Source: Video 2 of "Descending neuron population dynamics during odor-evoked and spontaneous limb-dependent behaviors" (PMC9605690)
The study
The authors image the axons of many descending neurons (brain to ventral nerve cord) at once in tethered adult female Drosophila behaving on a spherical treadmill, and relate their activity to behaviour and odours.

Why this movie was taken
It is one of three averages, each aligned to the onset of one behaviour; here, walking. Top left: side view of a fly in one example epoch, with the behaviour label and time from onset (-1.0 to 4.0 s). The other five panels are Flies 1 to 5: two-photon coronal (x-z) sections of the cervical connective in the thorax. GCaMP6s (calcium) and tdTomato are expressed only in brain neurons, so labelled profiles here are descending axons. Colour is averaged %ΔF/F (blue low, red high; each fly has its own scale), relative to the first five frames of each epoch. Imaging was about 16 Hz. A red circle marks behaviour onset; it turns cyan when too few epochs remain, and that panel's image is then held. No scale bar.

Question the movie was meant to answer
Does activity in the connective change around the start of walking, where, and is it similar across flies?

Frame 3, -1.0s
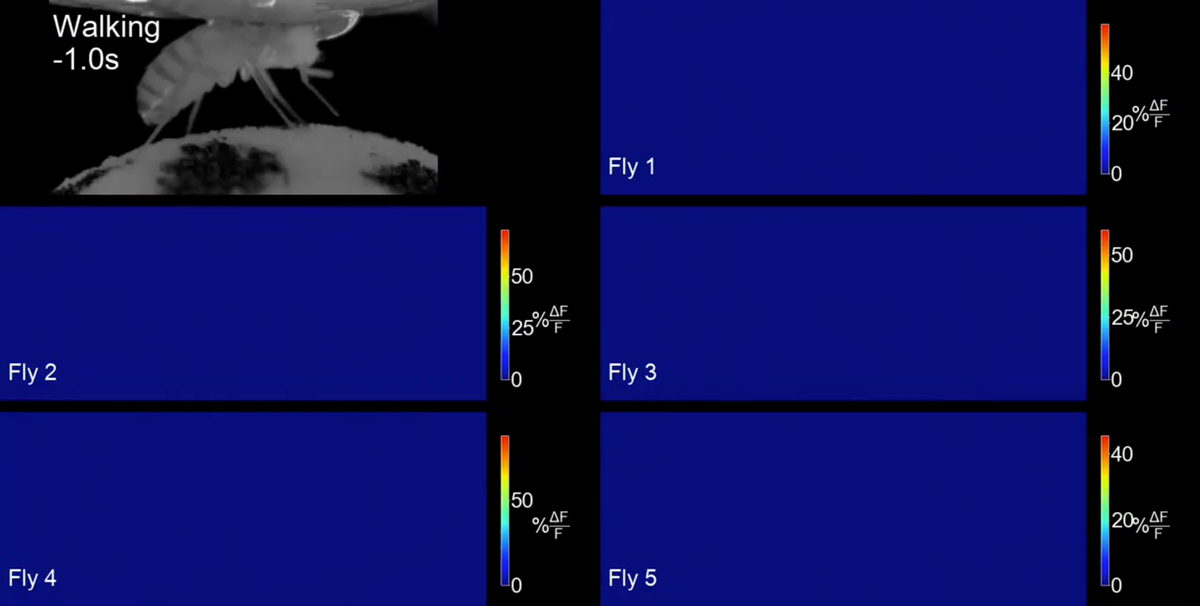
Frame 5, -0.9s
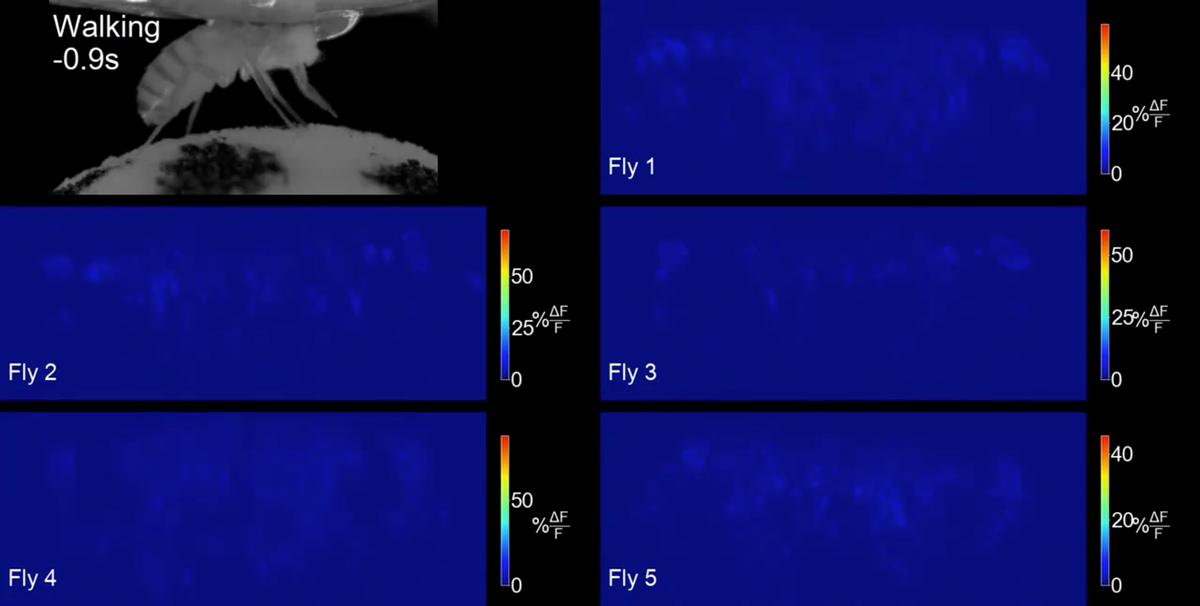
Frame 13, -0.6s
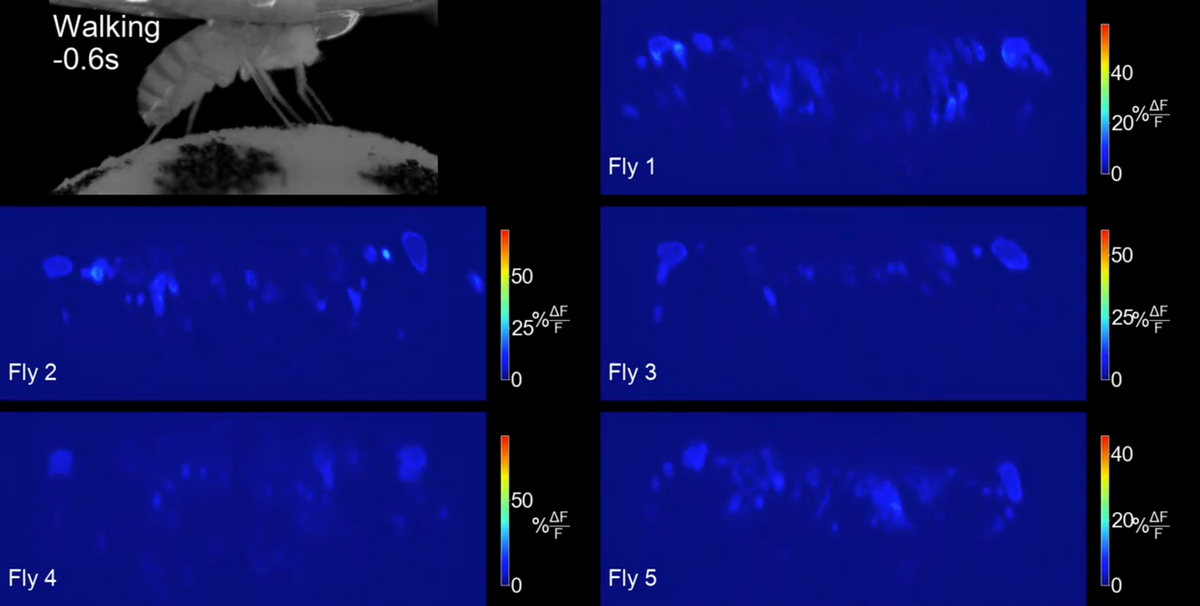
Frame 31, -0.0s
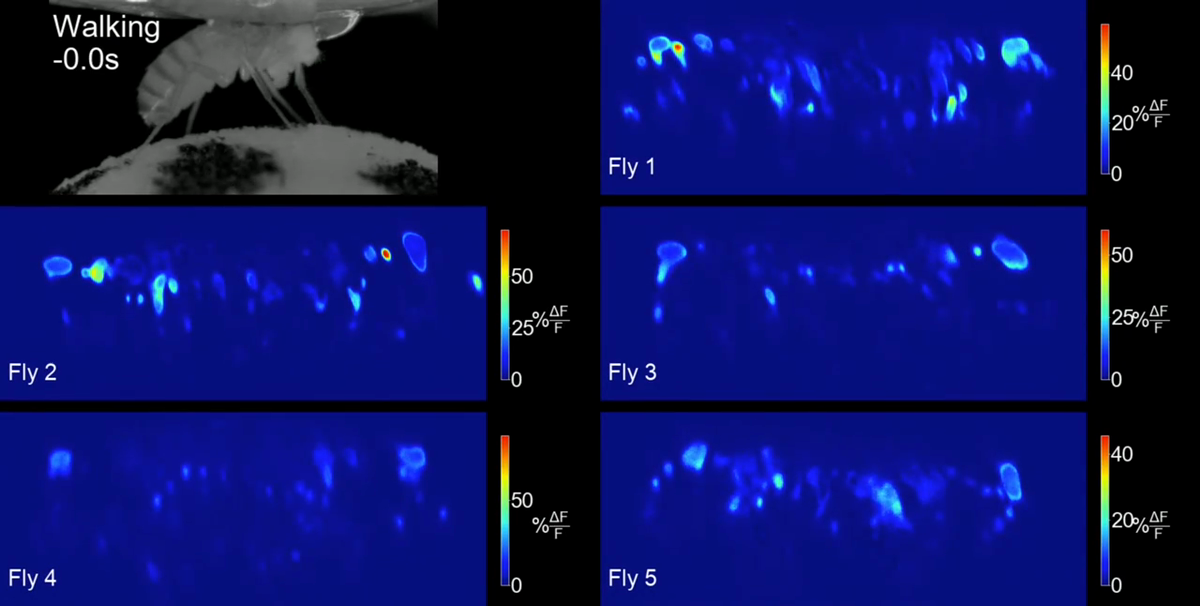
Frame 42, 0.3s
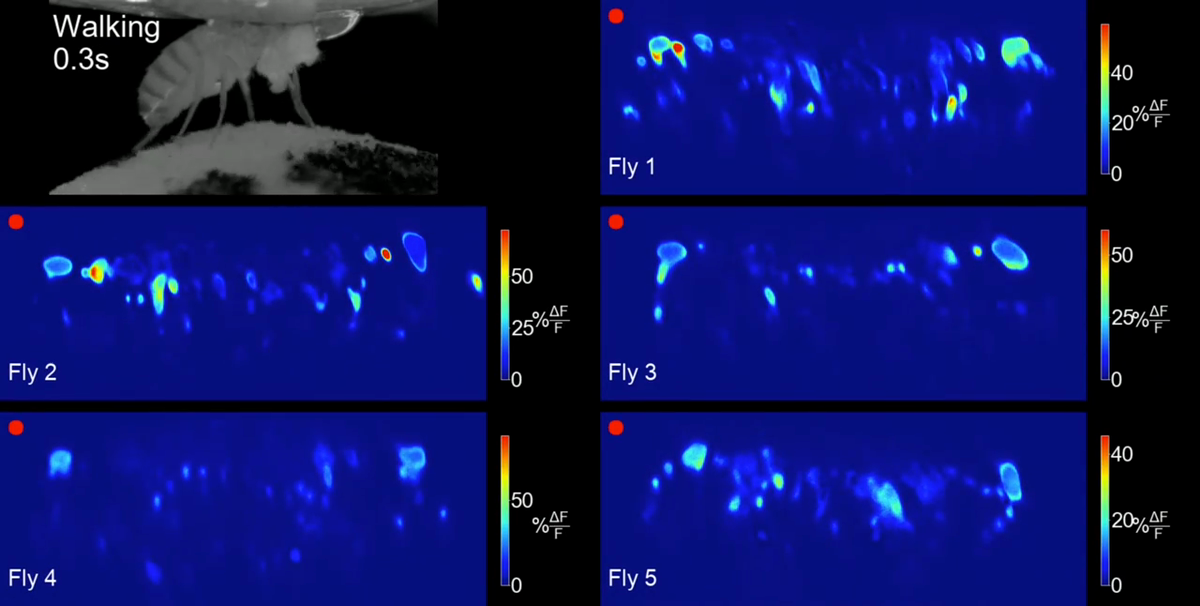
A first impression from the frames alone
A small lateral axon beside the large lateral profile leads the population and may be the same cell type across flies. Seen: in Fly 2 one tiny lateral profile is already the strongest signal at about -0.6 to -0.3 s and is near its scale limit by onset, while a profile touching it stays low and rises slowly for seconds. Fly 1 has a comparable early, strong small profile beside a large lateral one, and Fly 3 has a weaker one that saturates later. Neighbouring axons with such different time courses argue against shared motion or glow. Inference: this could be an early-recruited walk-initiation or arousal neuron, or just an axon with low baseline fluorescence or high sensor gain.

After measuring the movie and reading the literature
Brightest side axon is stronger, not earlier
A small nerve fibre at the side of the fly's neck lights up most strongly around the start of walking in two of five flies, but it rises with the same time course as its neighbours, so the film does not show that it fires first.

Descending neurons carry the brain's walking and steering signals through the neck. The first reader saw a tiny lateral axon that seemed to light up before its neighbours, and wondered whether it is an early walk-start neuron shared across flies.

The tests that would settle a lead, raw unclipped traces and turning direction in every epoch, cannot be run from this film. The test that could be run went against it.

The spot is real. In 2 of 5 flies (Flies 1 and 2) a small lateral profile is clearly the strongest before onset; Fly 3's candidate is only narrowly so. But 0 of 3 candidates leads once each axon is scaled to itself: they rank 34th of 35, 22nd of 27 and 9th of 15 for half-rise. Unclipped rims give ranks 16 of 39, 11 of 33 and 10 of 21, slightly earlier than the mean but within one standard deviation. A shift of about 0.2 s would have stood out; a smaller one would not. The first reader's own refuting condition is met at that resolution.

So why does it look early? A larger response crosses a fixed colour sooner. The response is measured against the first five frames of each block. In Video 5, with a session-wide baseline, the small axon is nearly silent in 2 of 3 epochs and jumps to about 800% in the third, while its large neighbour is at the ceiling in all three. A quiet start makes a big ratio and a bright start a small one. That link is my inference. The two profiles also do not touch.

The shared rise before onset is itself uncertain. Denoising used 30 frames on each side, about 1.9 s, and the paper's lag plot is broad. Whether these averages used denoised frames is unclear, so leakage from later activity is possible but untested.

The source paper already marks these axons in other ways. The Fly 1 and Fly 2 sites match, by eye, regions arrowed for the largest loadings during walking. All 3 candidate sites match regions that encode turning toward their own side: left in Fly 1, right in Flies 2 and 3. A steering-related axon, dominant on one side in each fly, is therefore likelier than a general walk starter. Whether it is one cell type is untested: Fly 3's time course differs, Flies 4 and 5 lack a strong match, and no registration was done.

Elsewhere, whole-brain imaging does find a few regions active before walking, so the question is fair. This film does not answer it.

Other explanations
1. Early walk-initiation or arousal neuron (about 4%). For: strong before labelled onset. Against: no scaled lead in 3 of 3; silent in some epochs and ipsilateral turn preference fit a side-specific signal better.
2. Same cell type in Flies 1-3 (about 45%, compatible with the main explanation). For: all three lie just medial to a large lateral profile; all three sites carry ipsilateral turn-encoding ROIs; Fly 2 left and Fly 3 left have opposite-preferring partners. Against: Fly 3 rises later and accelerates after onset; Flies 4 and 5 have no comparably strong profile at this site; several turn ROIs crowd the Fly 1 site. Needed and not run: tdTomato registration, connectome match, driver lines.
3. Low resting fluorescence or high sensor gain (about 50% as a contributor). For: faint site in the mean image, near-silent epochs. Against: it also reaches 808% with a session-wide baseline, so real activity is large at times. Expression level was not measured.
4. Motion or glow (under 3%). Against: stable separate spot with a dark gap; red-channel motion correction.

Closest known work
PMC9605690 (source, opened): nearest. Same axons; shows walk encoding, largest loadings and ipsilateral turn encoding at these sites. It does not rank onset times or name this cell; little is left as new.
PMC10168698 (opened): whole-brain imaging; most regions rise at or after walk onset, a few such as the posterior slope hundreds of ms before spontaneous walk. Same question, but brain regions, not single descending axons.
PMC11186778 (opened): DNp09 stimulation recruits other descending neurons seen in the connective; same preparation, but optogenetic drive and GNG neurons.
PMC12279373 and PMC12778575 (not opened; abstracts): identified descending neurons predict or influence steering; no identity link made here.

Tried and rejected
Scaling to own maximum was impossible at the clipped cores; used a pre-onset window and rim pixels, which may include background. The first half-rise script stopped partway and was rerun (22). Video 1 lags scattered from -3 to +3 sampled frames; the candidate sat at -1, clipped 21% of the time, behaviour label read crudely, so neither support nor refutation. First Video 5 decode ran out of memory (29). An earlier reading of Video 5 that the small axon is simply weak with a session-wide baseline is withdrawn: it reaches 808% in one epoch. Literature searches (26-28, 31, 32) found no paper on this axon.

